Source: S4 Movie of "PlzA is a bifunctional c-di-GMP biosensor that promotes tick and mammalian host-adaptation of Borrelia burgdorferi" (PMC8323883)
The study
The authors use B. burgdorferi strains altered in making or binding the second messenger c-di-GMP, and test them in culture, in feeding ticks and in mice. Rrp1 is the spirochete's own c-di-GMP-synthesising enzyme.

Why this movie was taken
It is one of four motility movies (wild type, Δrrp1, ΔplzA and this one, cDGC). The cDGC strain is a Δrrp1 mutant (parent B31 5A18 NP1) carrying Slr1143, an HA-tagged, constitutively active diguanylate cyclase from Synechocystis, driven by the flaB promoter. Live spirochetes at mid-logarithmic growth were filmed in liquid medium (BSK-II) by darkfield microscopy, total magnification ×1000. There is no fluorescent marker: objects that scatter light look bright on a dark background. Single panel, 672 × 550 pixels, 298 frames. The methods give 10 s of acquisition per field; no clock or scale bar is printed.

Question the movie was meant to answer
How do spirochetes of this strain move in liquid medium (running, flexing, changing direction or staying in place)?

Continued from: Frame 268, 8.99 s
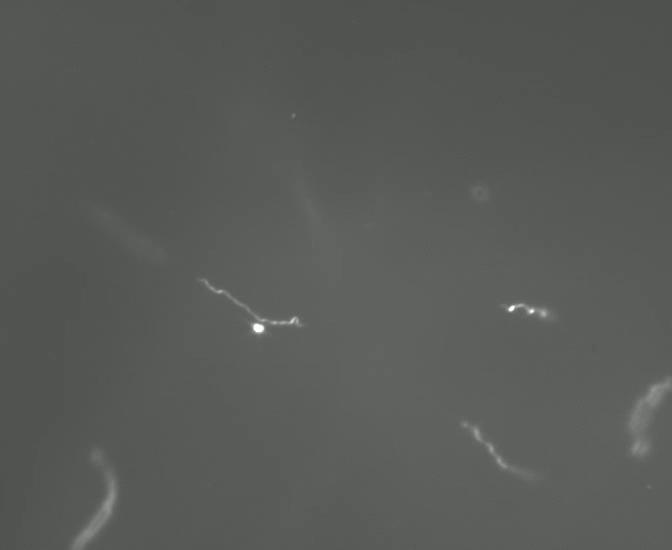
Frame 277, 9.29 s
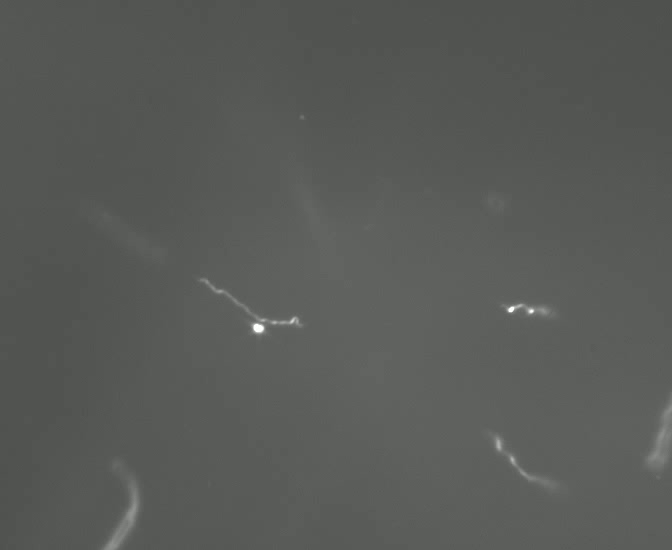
The held, tilted spirochete breaks its long pause with one wave cycle. Its crests rearrange by 9.02 s, with the far half brightening; its middle crest then steps toward the fixed end through 9.09 s and becomes the new bright point there. By 9.12–9.16 s the earlier pattern is back, and it holds to 9.29 s. The near end stays in place throughout. Because crests move in one direction by about one spacing, rather than going out and back, this fits a single wave cycle or one turn of the body better than a bend relaxing to a preferred shape.

The formerly curved cell's arc straightens from about 9.09 s as it leaves the field, so it was a transient bend or rolled out of view. The central-field free cell's trailing tip blurs while its leading end briefly sharpens, consistent with continued tilting.

That cell and the bowed cell travel similarly; the rounded object and specks lag, probably because flow varies with depth. The central cell is unchanged, and no run or reversal is evident.

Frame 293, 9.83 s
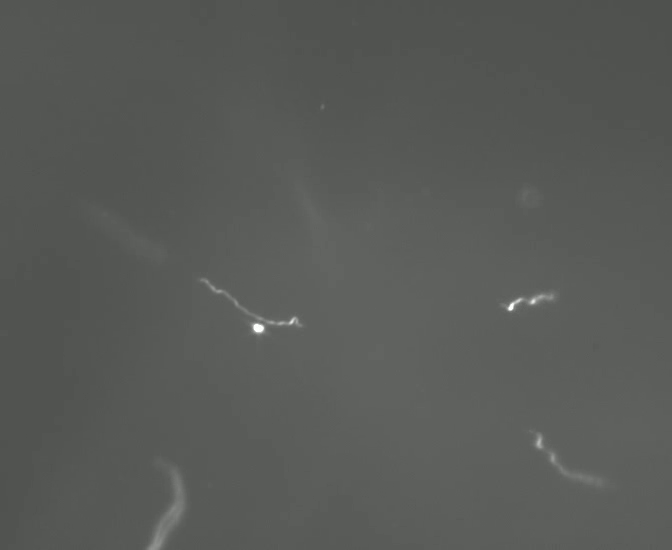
The attached spirochetes both change shape again, and neither gains ground. The held, tilted cell rests until about 9.63 s while its axis turns gradually, in step with the free cells' path, so that swing is probably passive in the flow. It then makes one wave cycle at about 9.66–9.80 s: slanted crests appear along its whole length at 9.73 s and step toward the fixed end. By 9.83 s its bright near point is back and its axis stays turned.

The central cell ends its long quiet spell: between about 9.39 and 9.56 s its sharp bend beside the sphere relaxes into a smooth curve while both ends hold. Its motors may still work against the attachment, though passive relaxation is possible.

The free cell keeps its crest positions and travels nearly as far as the bowed cell; the rounded object and speck follow more slowly, so flow at differing depths still explains its travel. In other work, losing the c-di-GMP-degrading enzyme PdeB increases flexing, whereas losing PdeA gives cells that run without reversing (PMC4013479). Bending in this field therefore does not by itself point to high c-di-GMP, and few cells and drift limit the inference.

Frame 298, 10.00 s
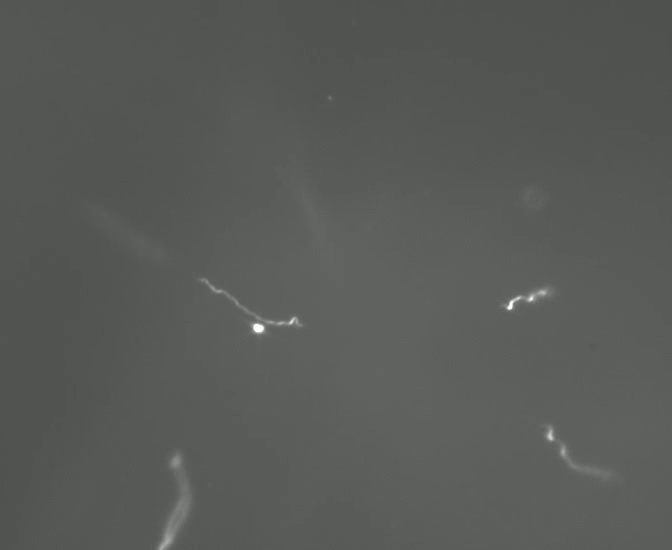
The bowed spirochete now reshapes its free end, so I should correct my suggestion that it was only passively curved. The faint hook at its tip shortens from about 9.90 s, and by 9.97 s it is replaced by a straighter end with a bright point that persists at 10.00 s. The tip has probably turned partly end-on through flagellar bending or body rolling, though flow could also turn it.

The held, tilted cell makes no further wave cycle: its crests hold their places after the cycle that ended near 9.80 s, and its slight extra turn follows the flow. The central cell keeps its relaxed curve, so that change was lasting rather than a brief flex. The central-field free cell holds its crest positions as it drifts in the same general direction as the bowed cell.

Across 10 s, these Slr1143-expressing cells reshape repeatedly, and the held, tilted cell shows waves moving only toward its fixed end, from several cycles per second early on to one or two per second late. None shows a clear run or reversal. Flow could hide slow swimming, and the held cells cannot reveal whether they would run if free.

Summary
*B. burgdorferi* moves by turning periplasmic flagella that bend its cell body. In other work, coordinated bundles at the two poles produce runs, and uncoordinated rotation produces flexing. In this strain, Slr1143 should make c-di-GMP constantly in place of Rrp1. The spirochetes reshaped repeatedly throughout 10 s. The curved cell's hook snapped open and re-curled many times (until about 5.4 s), then the body straightened within about 0.15 s, briefly showing evenly spaced crests. The central-field free cell kinked sharply by 4.44 s. The held, tilted cell drove waves from its free end toward its fixed end, nearly 30 cycles in all: about six in the first second, fastest near 2.3–2.5 s, and only one or two per second after about 6 s, as single cycles separated by pauses. Its axis swung with the flow. The central cell's free half flickered between straight and wavy near 3–3.9 s, was quiet from about 6.7 s, then relaxed its bend at 9.39–9.56 s. Free cells travelled mainly with the medium, sharing changes of speed and heading with each other and, later, with particles.

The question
The movie answers this partly. Spirochetes of this strain bend in liquid medium: free cells change from bowed to kinked to straighter (4.44, 7.98, 8.59 and 10.00 s). One held cell also drives an ordered wave whose direction shows no reversal. No clear run or reversal of travel appears. The two free cells' separation changed by less than half a body length between about 1.3 and 8.9 s; in other work, runs average about 13 µm/s (PMC10703414) in cells about 20 µm long (PMC7225975), so one of them running that way should have left the other behind. Changes of heading near 4 s and 6.6 s were shared, so they reflect flow. Staying in place is clear only for two cells that are probably attached. Slow swimming could be hidden, and few cells appear. In the companion wild-type movie, two cells bend and neither goes far beyond about one body length, so I cannot attribute this behaviour to constant c-di-GMP.

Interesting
1. The tilted cell's wave kept one direction, whichever way flow turned the cell, but slowed from several cycles per second to isolated cycles. Its thrust would pull away from the anchor. Falling motor output, growing attachment or a rolling body could explain it. Confidence is high for direction and slowing, low for cause. Faster imaging of tethered cells over longer times, including a paralysed *flaB* or *motB* mutant, would separate these.

2. The central cell's sphere-side half moved little while the other half alternated between straight and wavy, as a flat wave should if it rolls or twists. The sphere could be a bleb, round body or medium particle, and attachment there could limit bending. Confidence is moderate for attachment and rolling, low for the sphere's identity. Membrane and DNA dyes, gentle flow and adhesin mutants would test this.

3. The curved cell's rapid switch to even crests (5.39–5.72 s) came with a small lead over the other free cell, but along the flow rather than its own axis. It could be brief coordination of the two bundles, or a bent body rolling in faster flow. Confidence is low. Three-dimensional tracking in sealed, flow-free chambers, with added methylcellulose and tracer beads, would measure wave direction and true swimming, ideally while varying c-di-GMP and deleting *plzA*.

